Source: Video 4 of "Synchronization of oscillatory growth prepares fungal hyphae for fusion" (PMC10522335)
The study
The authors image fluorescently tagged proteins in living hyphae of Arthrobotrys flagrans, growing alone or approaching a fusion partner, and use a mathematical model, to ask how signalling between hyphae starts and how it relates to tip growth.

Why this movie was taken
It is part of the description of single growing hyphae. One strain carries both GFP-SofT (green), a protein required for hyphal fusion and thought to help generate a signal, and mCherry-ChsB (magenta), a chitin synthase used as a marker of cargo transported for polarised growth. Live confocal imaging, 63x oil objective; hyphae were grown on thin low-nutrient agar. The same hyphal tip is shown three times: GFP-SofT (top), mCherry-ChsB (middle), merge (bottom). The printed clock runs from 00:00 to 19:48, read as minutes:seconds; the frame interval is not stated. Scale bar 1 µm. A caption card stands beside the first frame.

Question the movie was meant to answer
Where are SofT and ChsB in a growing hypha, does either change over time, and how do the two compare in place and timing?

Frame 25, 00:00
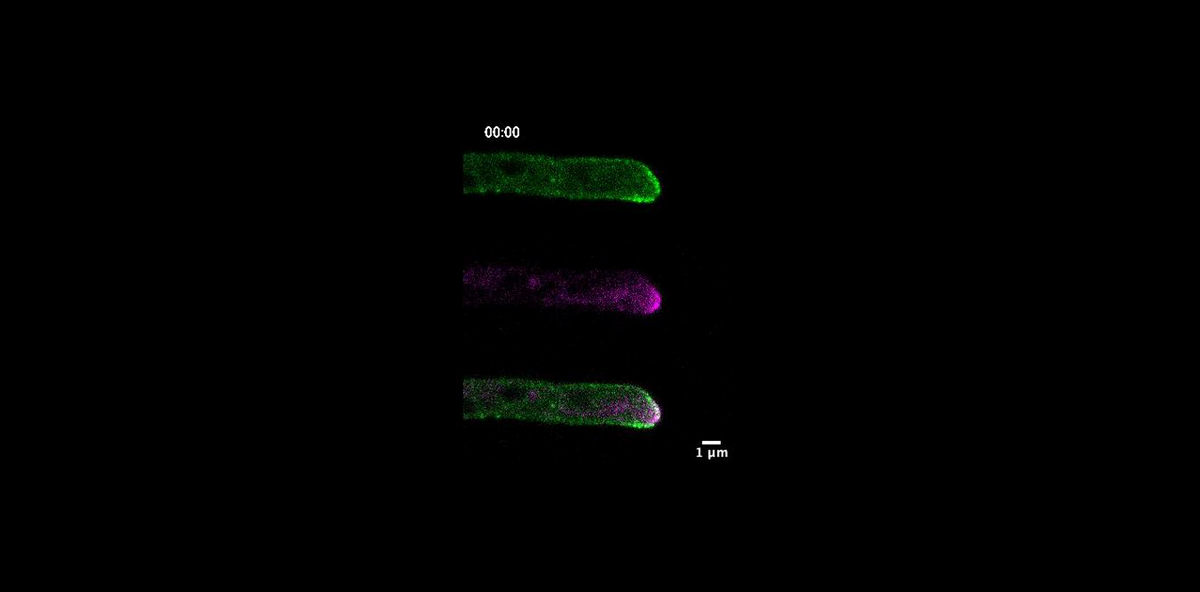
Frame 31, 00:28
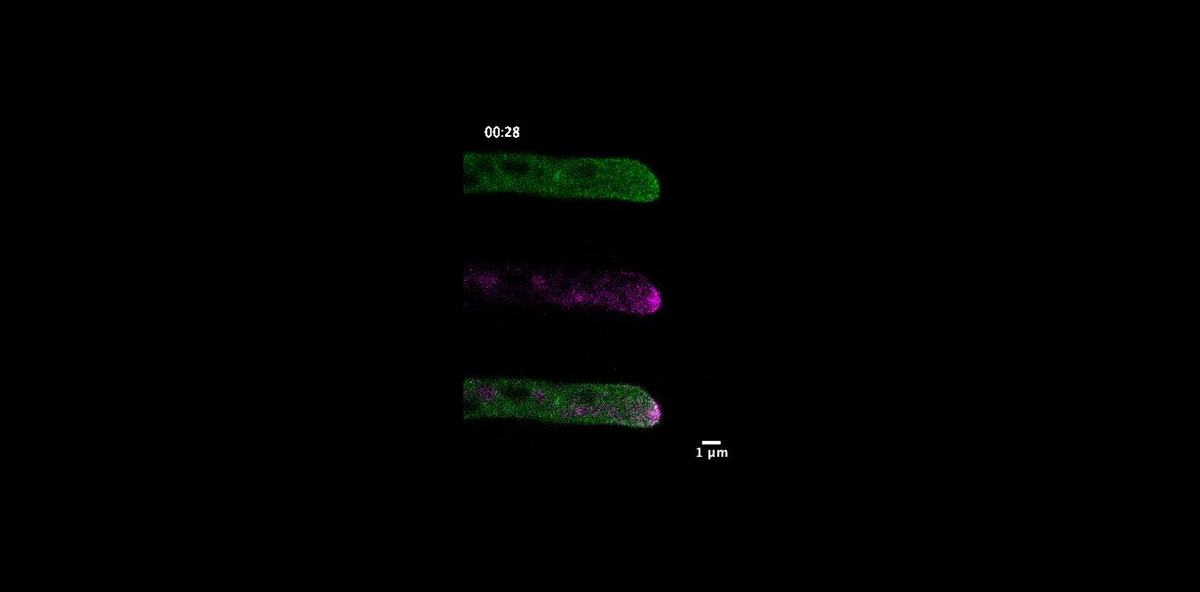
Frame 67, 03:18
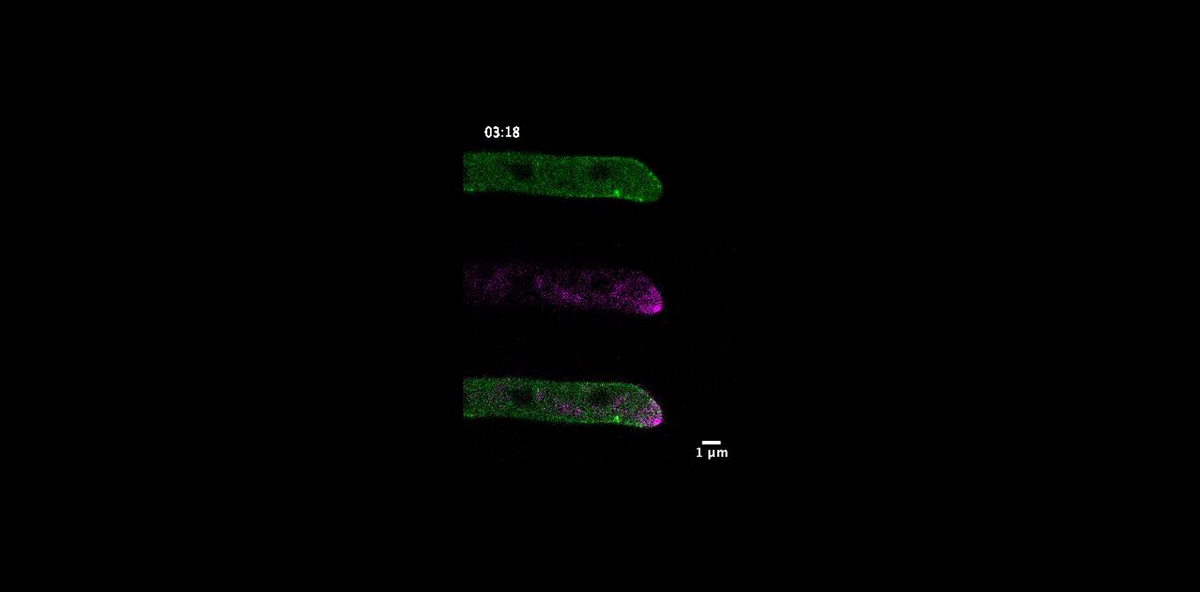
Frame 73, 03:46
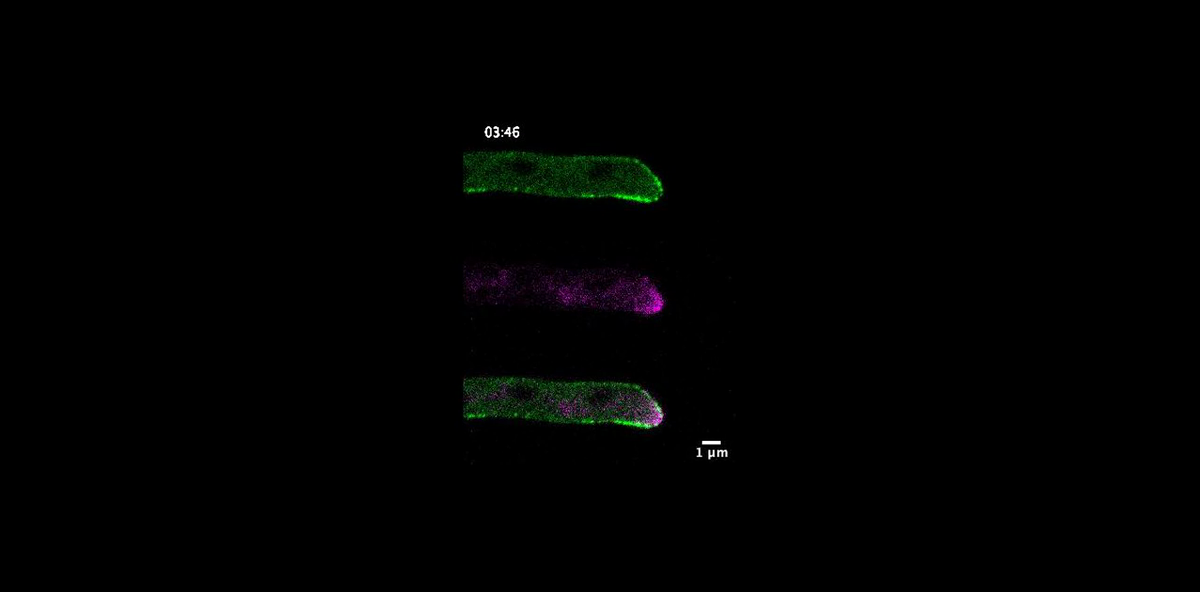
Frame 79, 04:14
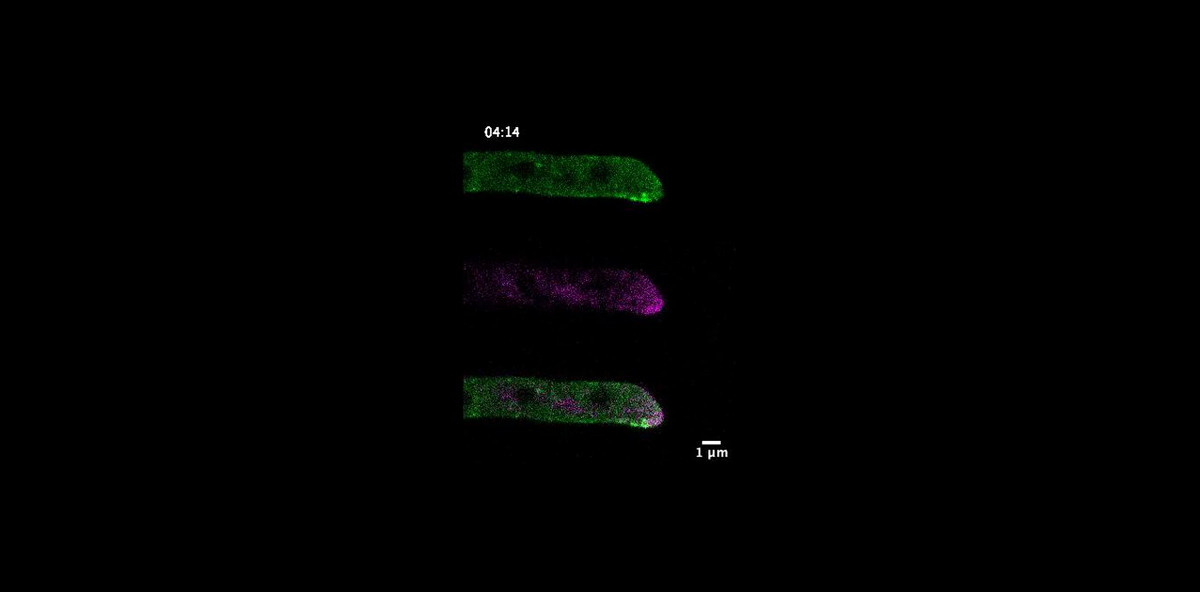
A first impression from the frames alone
SofT pulses on the tip cortex about every 3.5–4 min with no partner in view. SofT lines the cortex at 00:00, around 03:46, 07:32, 11:19–11:47, 15:33 and, more weakly, 18:52–19:20, and is largely cytosolic in between. The cytoplasm brightens as the cortex fades, so a fixed pool probably shuttles between cytosol and membrane. SofT is a fusion protein, so a rhythm in a hypha with no visible partner suggests an idling or broadcasting signal generator that a partner could later entrain. A partner outside the cropped field cannot be excluded.

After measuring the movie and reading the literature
Lone fungal hypha pulses a fusion protein
In one growing fungal hypha with no partner in view, a protein needed for cell fusion moves from the cell interior to the surface and back about every four minutes; the source paper is built on this rhythm, although this one hypha runs slower than the average it reports.

SofT is a scaffold that hyphae need in order to fuse. The first reader saw it line the surface of a solitary hypha and fade into the cytoplasm every 3.5-4 minutes. In the one hypha of this movie that is correct. The cortex-to-cytosol ratio peaks six times in 43 time points, with five intervals of 226-255 s. The 238 s period survives an autocorrelated-noise test (p = 0.003) and a mask that brightness cannot move. The shaft cortex pulses too. Cytoplasm dims by 7-17% as the cortex brightens while total green varies by 1.5%, so the protein is mainly redistributed. Two measures advise caution: ChsB shaft brightness and the darkest nuclear-region green dip moderately with the pulses, so a small focus component remains possible.

The meaning is only partly supported. What drives the cycle, whether it broadcasts anything, and whether a partner would entrain it are not tested by one cropped cell. Of two other single-hypha SofT movies, Video 1 repeats the rhythm at 156 s and Video 7 is ambiguous; Video 8 could not be tracked. The shuttle is shown here, suggested in Video 1 and not shown in Video 7.

It is not new. The source paper's first result is that SofT oscillates in single hyphae without partners, a monologue that later slows and locks into anti-phase with a partner. Figure 1e shows this very hypha; Figure 4g shows that tip SofT needs external calcium; the model already moves a signal pool between cytoplasm and membrane. A later Neurospora paper reports a related lone-cell rhythm of EOP-1.

One small discrepancy is left. The paper gives 137 ± 17 s and plots 60-180 s; this hypha runs at about 230 s and, by its scale bar, extends several-fold more slowly than those in Videos 1, 3 and 7. A slow rhythm in a slow hypha is plausible, but it is one case. A partner beyond the crop could slow it, and the scale bar makes the hypha oddly thin, so the printed calibration may be wrong. Sampling alias is excluded.

A tipward spread of each pulse appeared at three of five pulses, but Video 1 spoke against it, so I drop it.

The next step is the deposited raw data: period against extension rate for each hypha, with time and pixel size from metadata and uncropped fields to rule out neighbours.

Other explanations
These can overlap and the numbers need not sum to one.
1) Focus drift or bleaching. For: ChsB shaft mean and nuclear-region green dip moderately. Against: cortex rises while cytosol falls at constant total; ChsB width and texture do not follow. As the main cause: 0.03.
2) Partner outside the crop, with transitional slowing as the paper describes. For: slow growth, long period, bent tip. Against: five near-equal intervals without trend; the authors present it as tip growth. Cannot be tested; 0.15.
3) Wrong printed clock (137 s would need about 17 s per frame). For: the hypha is about 2.3 µm wide at its scale bar against 3.4-4.2 µm elsewhere, so calibration is doubtful. Against: Fig 1e uses the same times, though it could share the error. In hypha widths growth is still 3-15 times slower than in Videos 1, 3 and 7 on the printed clock; with a 17 s clock the gap to Video 3 would shrink to under twofold. 0.2.
4) Sampling alias of 137 s: rejected, since 28.3 s sampling resolves periods above 57 s.
5) Light or double-tag stress slowing the cell: not testable; 0.25 as a cause of slowness.

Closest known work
PMC10522335 (opened): same organism, protein, hypha and conclusion. What is left is only the longer period of this one hypha.
PMC13075794 (opened in passages): EOP-1, a SO partner in Neurospora, oscillates at about 8 min in lone germlings, while SO is said to be absent from lone tips. Same kind of rhythm; other protein and species.
PMC4238974 (abstract only): MAK-2 module oscillates out of phase with SOFT in interacting germlings.
PMC8733638 and PMC6453484 (search results only): same fungus, background; not read.

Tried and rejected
Tipward cortical wave: 3 of 5 pulses in Video 4, lag 12-20 s, below sampling; not in Video 1, correlations too low in Video 7. Stepwise growth with pulses: green edge confounded, ChsB edge unclear. Video 8 periods: tracking failed. Cytosol-cortex shuttle elsewhere: Video 1 raw r = +0.14 for the first 1 µm of tip cortex but -0.60 for the first 5 µm; Video 7 raw r = +0.47 and -0.03. Dividing by total gives -0.90 and -0.62, but that division forces a negative value, so I do not count it. Shuttle is therefore shown in Video 4, suggested in Video 1, not shown in Video 7.

